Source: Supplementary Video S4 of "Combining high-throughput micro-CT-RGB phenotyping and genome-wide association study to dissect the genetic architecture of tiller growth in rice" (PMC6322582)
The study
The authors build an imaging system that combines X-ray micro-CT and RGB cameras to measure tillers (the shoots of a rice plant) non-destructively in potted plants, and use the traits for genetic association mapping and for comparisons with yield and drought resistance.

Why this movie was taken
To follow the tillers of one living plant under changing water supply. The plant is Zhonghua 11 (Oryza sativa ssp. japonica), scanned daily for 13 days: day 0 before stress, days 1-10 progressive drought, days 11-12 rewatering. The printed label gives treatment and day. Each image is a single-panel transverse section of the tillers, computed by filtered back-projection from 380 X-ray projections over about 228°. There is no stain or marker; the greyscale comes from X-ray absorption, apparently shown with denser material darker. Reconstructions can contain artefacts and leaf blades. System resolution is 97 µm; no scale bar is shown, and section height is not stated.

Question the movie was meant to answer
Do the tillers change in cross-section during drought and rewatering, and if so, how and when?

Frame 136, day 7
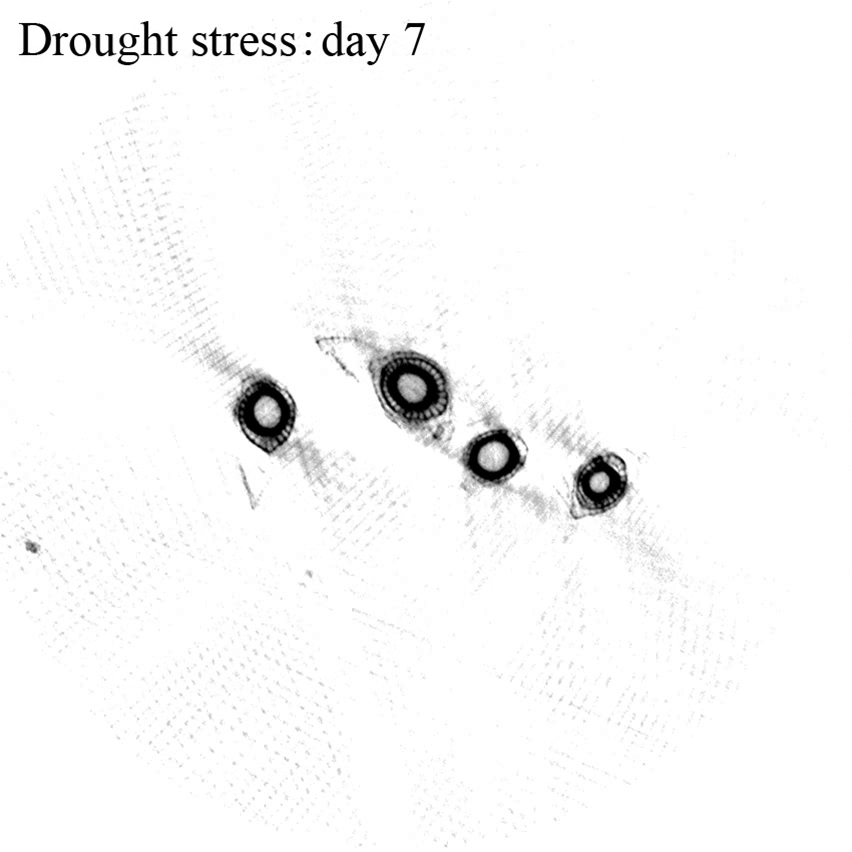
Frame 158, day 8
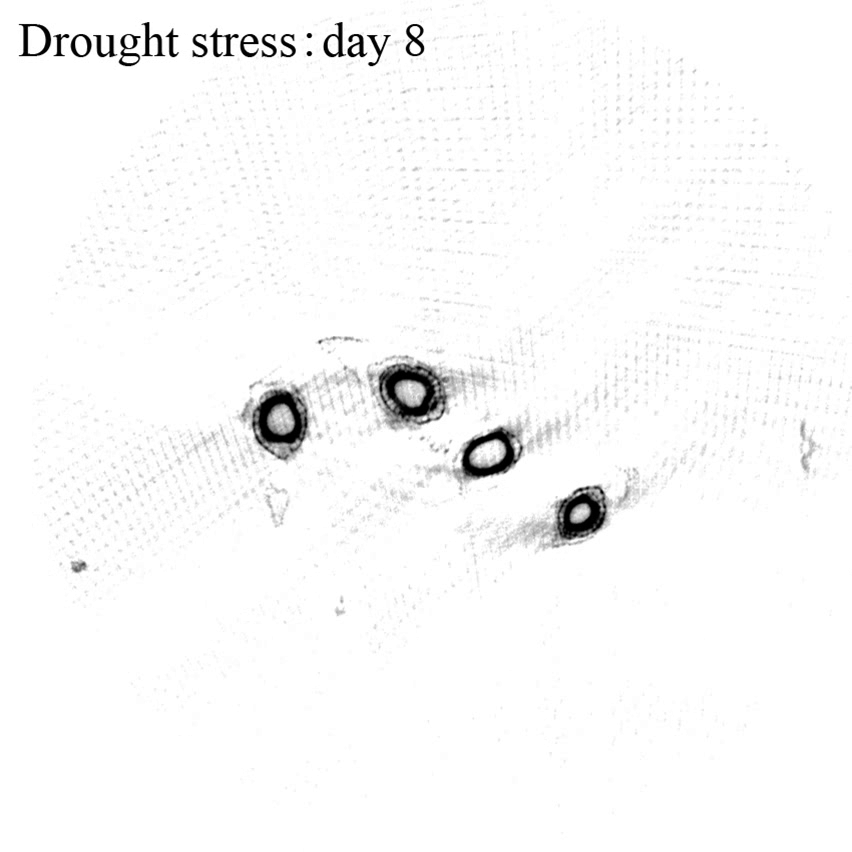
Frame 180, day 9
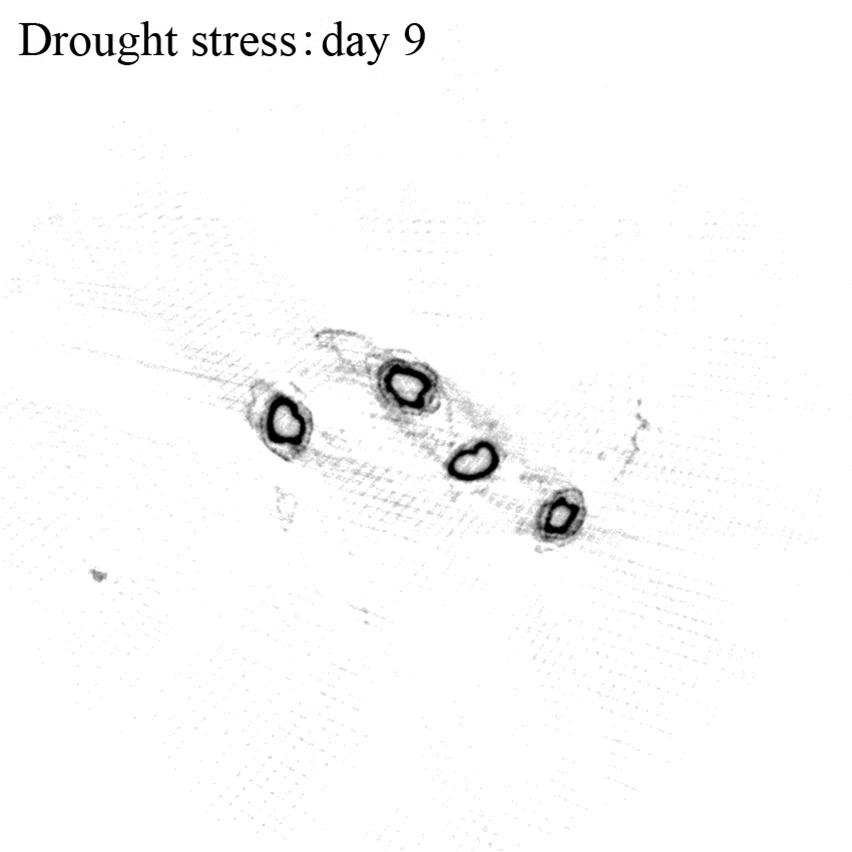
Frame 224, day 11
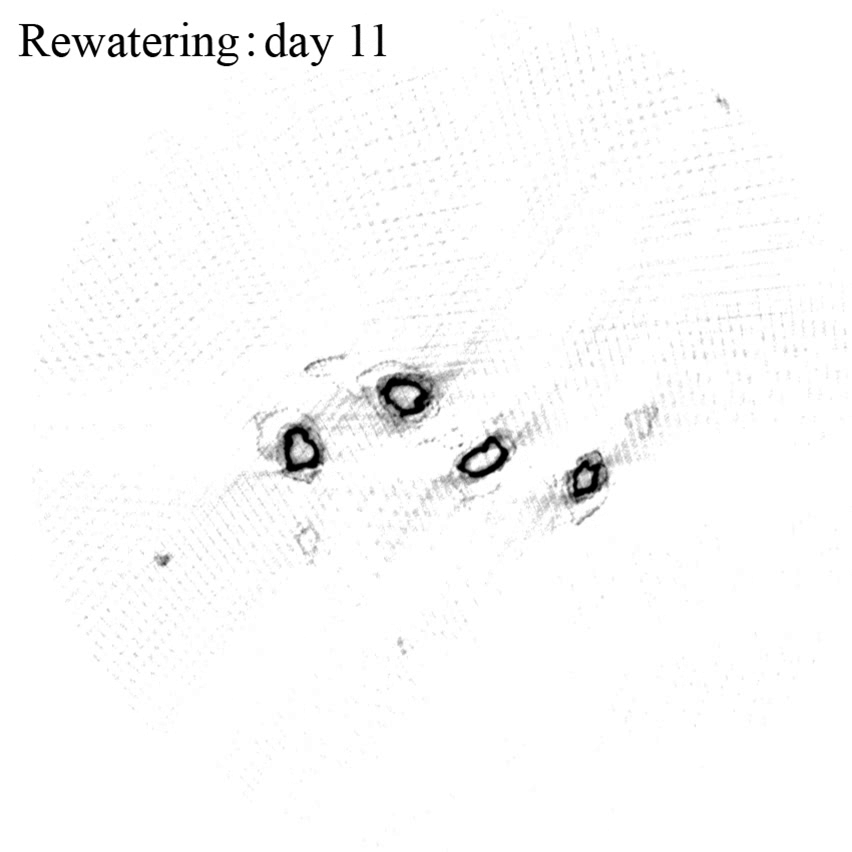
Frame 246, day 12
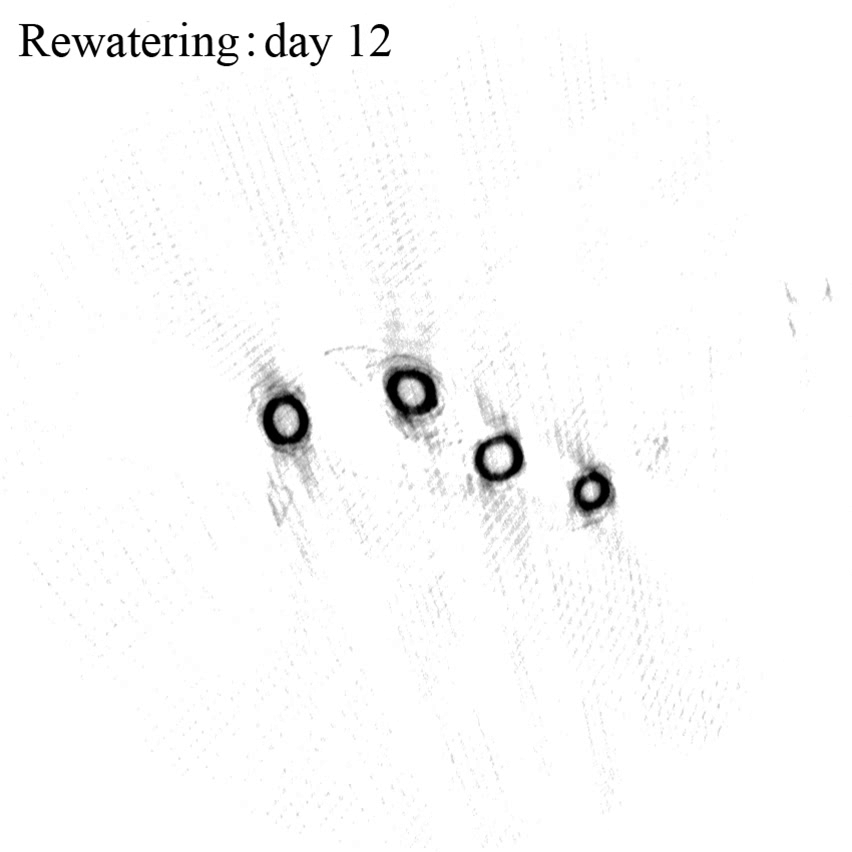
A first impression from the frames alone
The tiller clump closes during culm collapse and reopens on rewatering. Seen in frames: the tiller centres keep nearly constant spacing through day 7, draw together on days 8-10, and spread again by day 12. Rough contact-sheet estimates put the leftmost-to-rightmost span about a fifth smaller on day 10 than on day 7, with most of it regained on day 12. The span begins to widen on day 11, while the culms are still closed in, so the two recoveries may not share a cause. Inference: loss of turgor in culm or sheath bases may let tillers sag or lose their splay, and returning stiffness restores it. If real, tiller spacing is a simple whole-plant drought readout that needs no resolution of thin walls. Handling, wilting leaves pulling on stems, or a slice at a different height could do the same.

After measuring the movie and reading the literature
Drought-stricken rice stems crowd together, then spread
In daily X-ray slices of one potted rice plant, the four stems sat about a fifth closer together at the depth of drought and had moved partly apart again two days after rewatering, but with one plant, no watered control and no stated slice height the cause is untested.

What cannot be tested comes first. This is one droughted plant, with one slice per day, no watered partner, no stated slice height and no repeat scan. Cause and mechanism are therefore open.

What is seen is clear. A rice plant is a fan of tillers splayed from a common base, and this movie is 13 daily X-ray sections of such a fan. The distance between the outer tillers is about 330 px on days 0-5, 342 on day 7, then 315, 291 and 270 on days 8-10, and 287 and 315 after rewatering. On day 10 all six pair distances lie below their day 0-5 means, at 0.80-0.95; by day 12 they are at 0.94-1.01. From day 7 to day 10 the outer gaps shrink by 23% and 15% while the middle gap hardly changes, and the reconstruction circle keeps its size, so this is not magnification.

The closing follows tiller area from day 7 to 12 (r = 0.96, six consecutive scans). In the paper's growth-series plant the clump closes in none of five measured intervals. That favours a real movement linked to water, which I put at about 55%. But that plant opens by 13-15% in some three-day intervals, so spacing is not an inherently stable quantity.

The strongest rival is slice height. In the paper's height stack, spacing grows by over half through the stack, so a slice nearer the soil would mimic closing. The drought series, too, is mainly a one-parameter change (87%). Against this, reopening does not retrace closing: days 8 and 12 have equal span but differ in shape by 8 px, where height alone leaves under half a pixel. Handling or growth residuals of 3-14 px in the growth series make that only suggestive. The proposed mechanism, turgor loss letting tillers sag, is not shown; sagging would more naturally widen the clump.

The early widening on day 11, before the culms recover, is in the pixels but rests mainly on the rightmost tiller.

The paper says tillers shrink, wilt and completely recover, and measures no spacing here. Fig. 11E-G displays the change without comment. Its 'day 10' panel is the movie's day 9 scan, so one label is wrong.

The nearest work opened, PMC5913589, reports reversible drought changes in whole-shoot outline, attributed to leaves. Only the basal spacing is left as new. It could be tested by two-slice tiller angles on the original daily scans, beside a watered plant.

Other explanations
1. A different slice height on the plant (about 25%). For: height is not stated for S4; in S2 height alone takes maximum span from 239 to 388 px and is almost one-parameter (99.9% of shape variance); the drought series is also mainly one-parameter (87%). Against: graded over days and aligned with watering; soil shrinkage should put a fixed slice higher, hence wider (inference); closing and opening do not retrace (days 8 and 12 have equal span, shapes 8.2 px apart; days 9 and 11, 6.9 px), whereas height alone in S2 leaves 0.46 px median. Not decisive: shape residuals between S3 sessions, from handling and growth, are 2.6-13.5 px.
2. Handling, pot tilt, or dead blades pulling stems (about 15%). For: those same residuals; single pairs in S3 do shorten (4 of 108 pair-intervals fell over 5%, 1 over 10%, late sessions); pot orientation on the stage varied (streaks). Against: no coherent closing in 5 of 5 intervals.
3. Display scale or cropping (under 3%). Against: circle radius and uneven gaps.
4. Centroids moved by buckling or sheath loss alone (under 5%). A-B lost 34 px, more than distortion of a culm of this size should give (inference).

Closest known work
Nearest: PMC5913589 (opened). Same: rice, 13 days of daily imaging, shoot shape descriptors change in drought and reverse after rehydration. Differs: RGB outline of the whole shoot, attributed to leaf rolling; no culm positions. Left as new: only that culm spacing near the base may also close and reopen, in one plant.
PMC6322582 (opened; source): same plant; reports culm shrinkage and recovery, not spacing.
PMC7417419 (opened): rice compactness, convex hull and width under drought and rewatering; whole canopy and leaf wilting.
PMC9105778 (opened): rice tiller angle changes with development through TAC1; slow; no passage returned for 'drought' or 'water' concerned water status.
PMC11209554 and PMC7355443 (not opened, abstracts only): Arabidopsis compactness in drought; wheat leaf wilting and recovery.
Ten searches surfaced no report of reversible basal tiller closing; open-access titles and abstracts only.

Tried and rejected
Magnification change (circle radius and uniform scale): rejected. A first circle fit returned no output and was redone. In-plane rotation: not used, images were evidently rotated by hand (Fig. 11G against movie). Loose leaf fragments as fiducials: rejected, they drift. Pure height slip: tested with S2 as positive control; disfavoured, not excluded. Automatic S3 spans were spoiled by panel-edge artefacts, so tillers were matched by position instead; matching in the earlier sessions is less sure because the plant was growing, and the first session and the fourth-to-sixth session steps were not measured. S2 contains repeated frames, so its frame number is not a millimetre scale. At the strictest threshold tiller C on day 3 was fragmented, so looser thresholds were used. My earlier statement that the growth-series plant holds its scale within 2% is true only of three late intervals; earlier it opens by 13-15% per interval.

